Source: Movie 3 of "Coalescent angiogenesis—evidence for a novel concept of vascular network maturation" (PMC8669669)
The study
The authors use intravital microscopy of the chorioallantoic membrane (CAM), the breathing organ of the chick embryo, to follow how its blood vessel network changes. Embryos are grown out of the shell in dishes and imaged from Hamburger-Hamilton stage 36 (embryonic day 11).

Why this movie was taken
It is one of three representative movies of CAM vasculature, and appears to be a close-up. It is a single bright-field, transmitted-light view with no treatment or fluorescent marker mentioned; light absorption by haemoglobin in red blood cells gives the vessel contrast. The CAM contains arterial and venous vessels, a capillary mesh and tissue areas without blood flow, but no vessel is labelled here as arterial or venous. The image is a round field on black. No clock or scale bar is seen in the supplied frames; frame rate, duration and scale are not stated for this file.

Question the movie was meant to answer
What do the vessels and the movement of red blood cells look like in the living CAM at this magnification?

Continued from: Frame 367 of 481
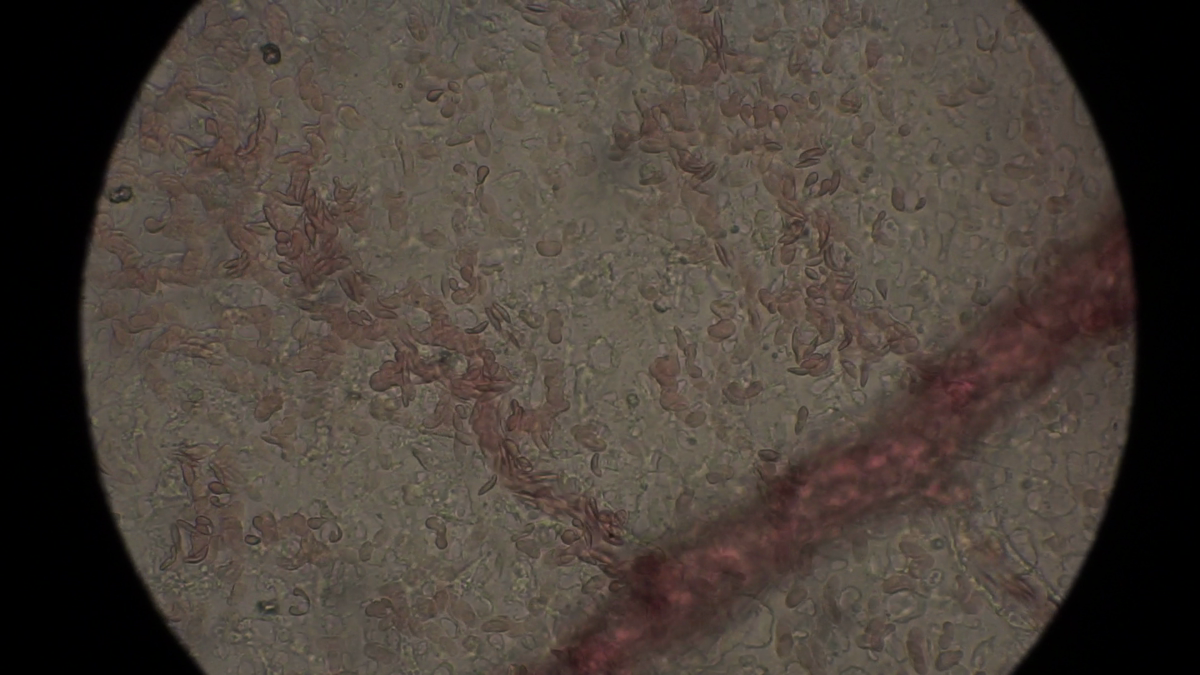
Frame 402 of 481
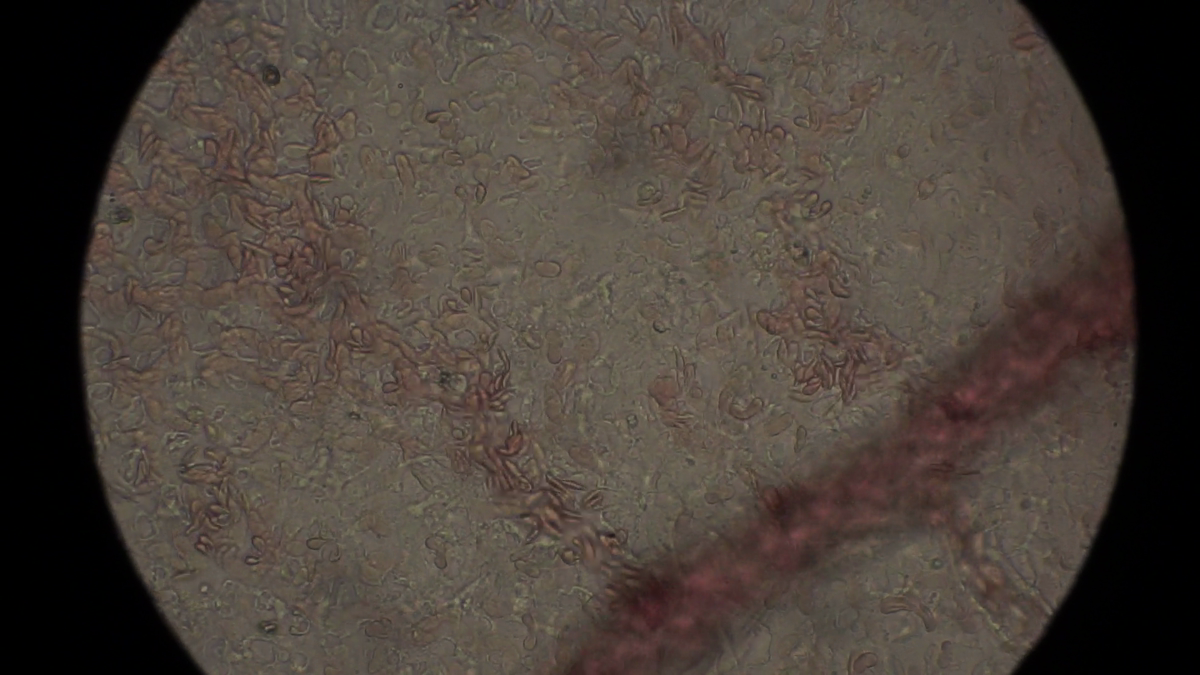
Red cells still leave the arteriole in bursts, and in the branch farther along one burst now ends in crowding at the entrance to the mesh. The gap at its mouth closes as stacked cells reach out from the trunk, they string into a continuous file beside a dense patch, and then the connection thins. The cells already released finally pack in a jumble just outside the mouth, where the stream from one outlet divides among narrow capillaries. The trunk is between two slow phases and flowing fast at this moment, so a heartbeat trough does not explain the pile-up. The short connection also trades one cell for slender pairs, a trailing group and then a fringe at the trunk edge.

By the end the tissue has shifted and mesh cells everywhere look like thin outlines. A focal change probably accounts for much of this, so it does not show capillaries emptying. The oval cell beside the trunk loses contrast but is still in place, and by about frame 384–388 another cell has parked beside it, in the spot an earlier one vacated. The rounded cluster remains, and the vessel layout is unchanged.

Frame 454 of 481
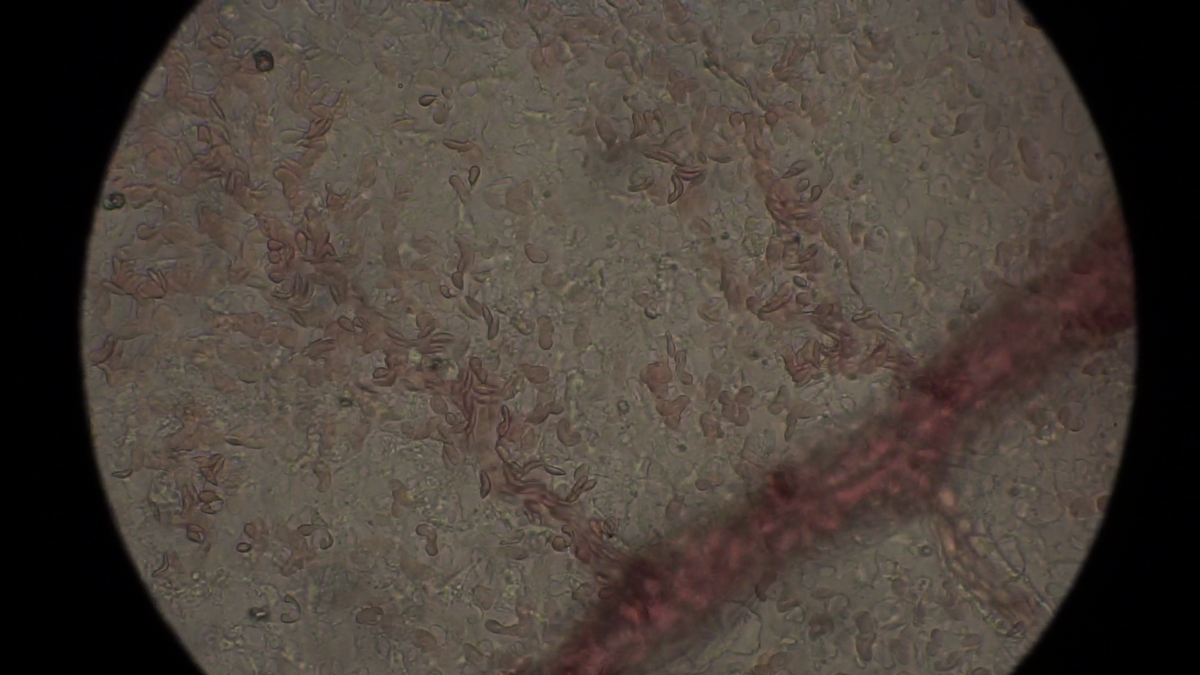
The crowd in the branch farther along thins as its cells pass into the mesh, while new cells string out from the trunk and form a packed file beginning at the dense patch there. The mouth then thins while cells bunch beyond it. Next, slender cells leave the mouth into two arms, which still divide there now, further supporting one outlet feeding two mesh routes.

The short connection keeps renewing a tuft at the trunk edge. The opposite branch alternates between clumps and pale gaps, and cells in the adjacent trunk finally align in long streaks. The trunk is then in a surge, so fast movement probably draws out the streaks, with laminar alignment possibly contributing.

Mesh cells again look like filled ovals, confirming that their earlier thin outlines did not mean emptied capillaries. The stationary oval cell never leaves its place, whereas the cell parked beside it slides away at about frames 452–454. Nearby, the curved cell around the tissue island is joined by another from about 440–446, so the two now form a three-lobed clump. This suggests that cells can accumulate where capillary flow is slow. Vessel layout is unchanged.

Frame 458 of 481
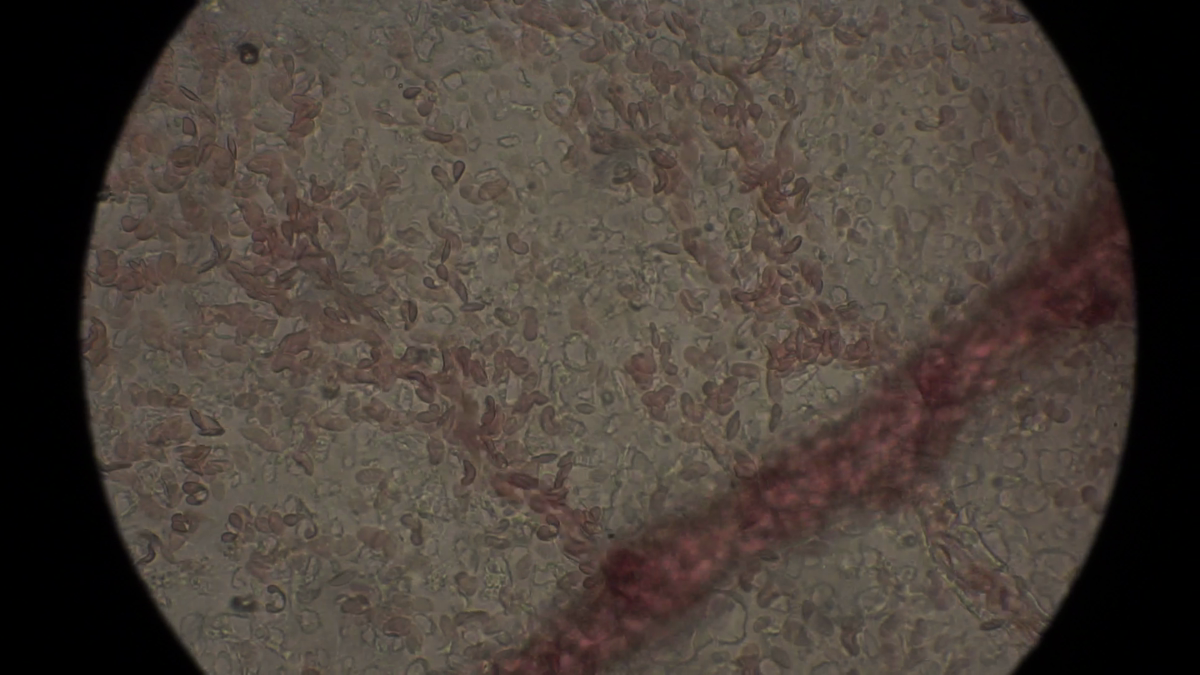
Flow through the arteriole slows as a surge declines. The trunk begins with long parallel streaks, which break into short, grainy elements and, briefly, separate cell outlines. In the opposite branch, cells stretched along the axis give way to distinct bent and clumped ones. The trunk's cells go from roughly one and a half cell lengths per frame to about one over these few frames, on the way to the next slow phase. With less shear, red cells can lose their alignment and jostle. Plumper mesh cells everywhere also point to a focus change, which may add to the difference.

In the branch farther along, the two-armed file breaks up. A crosswise stack in one arm stays nearly in place while cells thin out between it and the trunk, leaving a near-gap beside a dense patch. Cells already released are held up in the mesh while few new ones leave the mouth. At the short connection, a rounded cell lingers at the mouth in the last views, and the three-lobed clump nearby keeps its shape, marking stagnation. Vessel layout is unchanged.

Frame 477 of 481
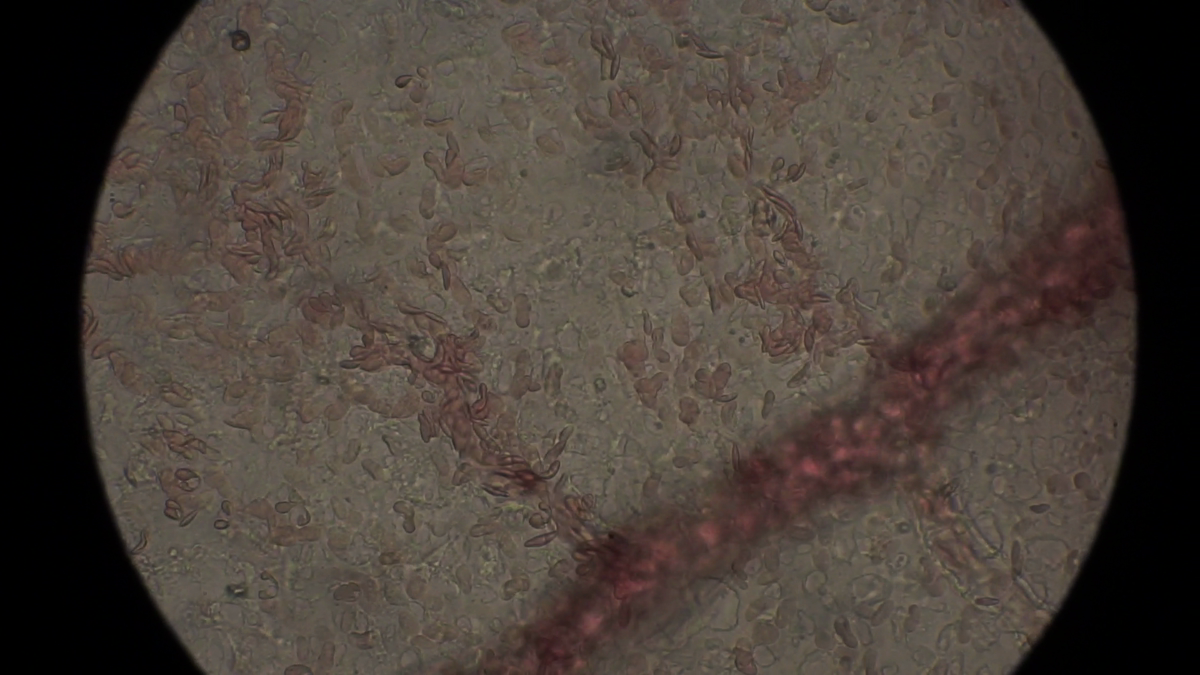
The slowdown is one beat's trough rather than a standstill: the trunk keeps moving toward the larger branch through its slow phase near frame 463, surges, and is slowing again now. In the branch farther along, packed cells close the gap at the mouth, then new slender cells string out from the dense patch in the trunk. The mouth then thins while cells bunch beyond it, and a few now bridge it. This is repeated release, advance and crowding in a branch fed by the arteriole.

The opposite branch briefly fills with a file leaving the trunk, then turns pale between clear walls, and now carries a small group near its mouth, where a new train is entering. Its timing only partly matches the first branch, so local sharing of cells probably matters more for these gaps than any shared heartbeat rhythm. The larger branch stays well supplied.

The three-lobed clump and the rounded cluster keep their places, with small changes in the clump's outline as passing cells touch it. Mesh cells look thinner again, probably from focus. Vessel layout is unchanged.

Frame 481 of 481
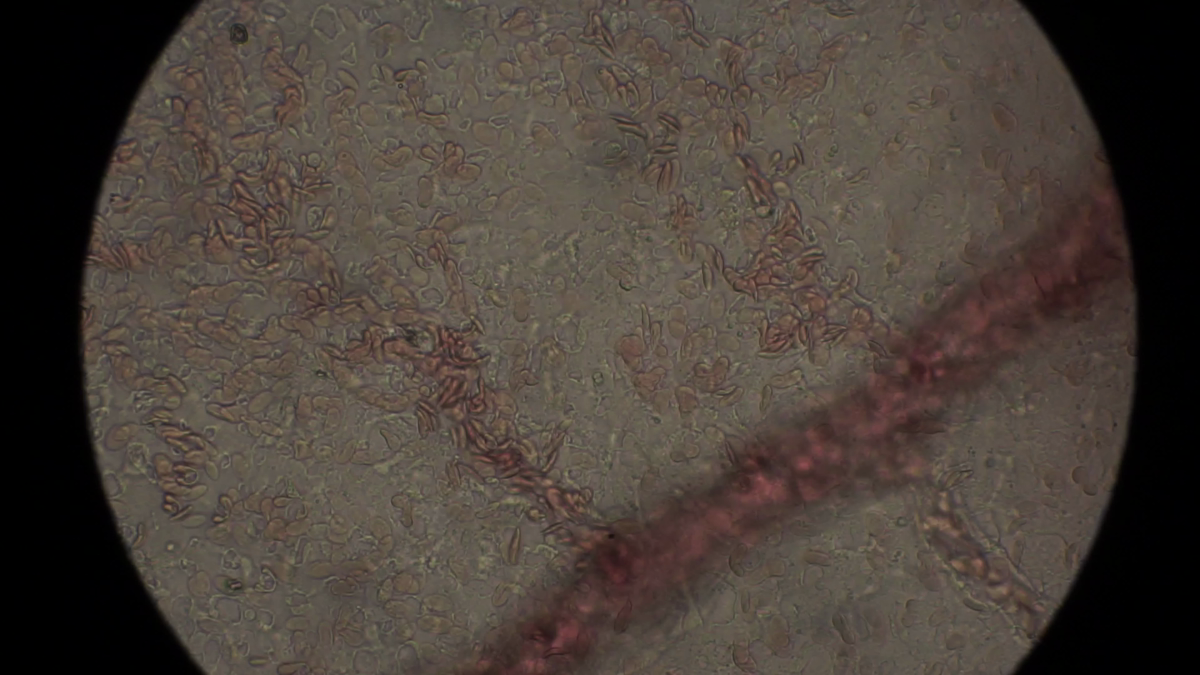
The arteriole is still supplying the same vessels as the movie ends, and the opposite branch receives a new train. It begins with a small group of cells near its mouth, and clumps then occupy it progressively farther out until a nearly continuous file lies between its walls. This filling away from the trunk agrees with the direction of cell movement in this branch and confirms that it carries blood outward.

In the branch farther along, a few slender cells line up at the mouth beside a persistent dense patch while others stay bunched beyond it, another partial release into the mesh. The short connection regains a pair of edge-on cells at the trunk edge. The larger branch stays packed, its cells looking crisper, and mesh outlines sharpen everywhere in the last frame, which points to focus rather than better perfusion.

The rounded cluster and the newer three-lobed clump remain in their sluggish segments. Vessel layout is unchanged: the arteriole's flow pulses regularly, and its branches feed the mesh in irregular trains through stable vessels.

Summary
The chorioallantoic membrane oxygenates the embryo's blood by spreading it through a dense capillary mesh between feeding arteries and draining veins. Nucleated red cells, seen by their haemoglobin, mark the perfused paths. No clock or frame rate is given, so times are frame numbers.

The wide trunk feeds the mesh. At every measurable moment its cells run from the junction of the branch farther along toward the larger branch, and cells leave it into both of these, the short connection and the opposite branch. By direction of flow it is an arteriole. Its flow pulses regularly: 27 slow phases, about 17.5 frames apart, at roughly half a cell length per frame, separated by surges of more than one. Each surge starts abruptly and declines gradually, as a heartbeat would drive it.

The branches are supplied in irregular trains. The branch farther along gaps and refills repeatedly; the larger branch thins near the trunk by 310 and refills by 355; the opposite branch stays perfused and visibly fills outward at 477–481. Vessel layout stays the same from frame 1 to 481, although the whole tissue shifts and focus varies, most clearly around 200–212.

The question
The movie answers this well. It shows a capillary mesh of mostly single, bending red cells, small branches holding aligned files, and a pulsatile trunk with overlapping cells. Frame by frame, cells can be seen leaving the trunk, for example at the short connection (243–250) and the branch farther along (357–359). It also shows uneven traffic: trains, plasma-like gaps, and mesh spots where cells stand still while others pass.

It does not give absolute speed or heart rate, because frame rate and scale are not stated. Naming the trunk an arteriole rests on flow direction and pulse shape, not on a vessel marker, and no draining venule is identified in this view.

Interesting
1. The trunk pulses regularly, but no matching rhythm was detected in cell content at the mouths of the two main branches; changes at the mouth of the branch farther along reach its body about 12 frames later (correlation 0.4). This mouth feeds two mesh routes. Uneven sharing of cells at the take-off could cause the gaps. The missing rhythm is moderately secure; the cause is a guess. Calibrated high-speed imaging with cell counts in each arm would test it.

2. A rounded, haemoglobin-coloured cluster and an oval cell beside the trunk keep their places from frame 1 to 481. Beside the oval, one cell parks from about 230 to 335 and another from about 384 to 453, then each leaves. A curved cell settles around a tissue island by 343 and forms a three-lobed clump with another from about 446. Sluggish pockets, early loss of a segment, or cells outside vessels are possible. Persistence is clear; the cause is not. A plasma tracer, an endothelial label and later re-imaging would separate these.

3. Dense patches persist in the trunk at the branch mouths, even when the file beyond them breaks (221, 236, 458). In the day-10 membrane, vertical vessels along arterioles appear as optically dense spots where red cells stack toward the viewer (PMC6303259), and these patches probably show the same geometry. Confocal stacks with velocimetry at the junctions would test it.

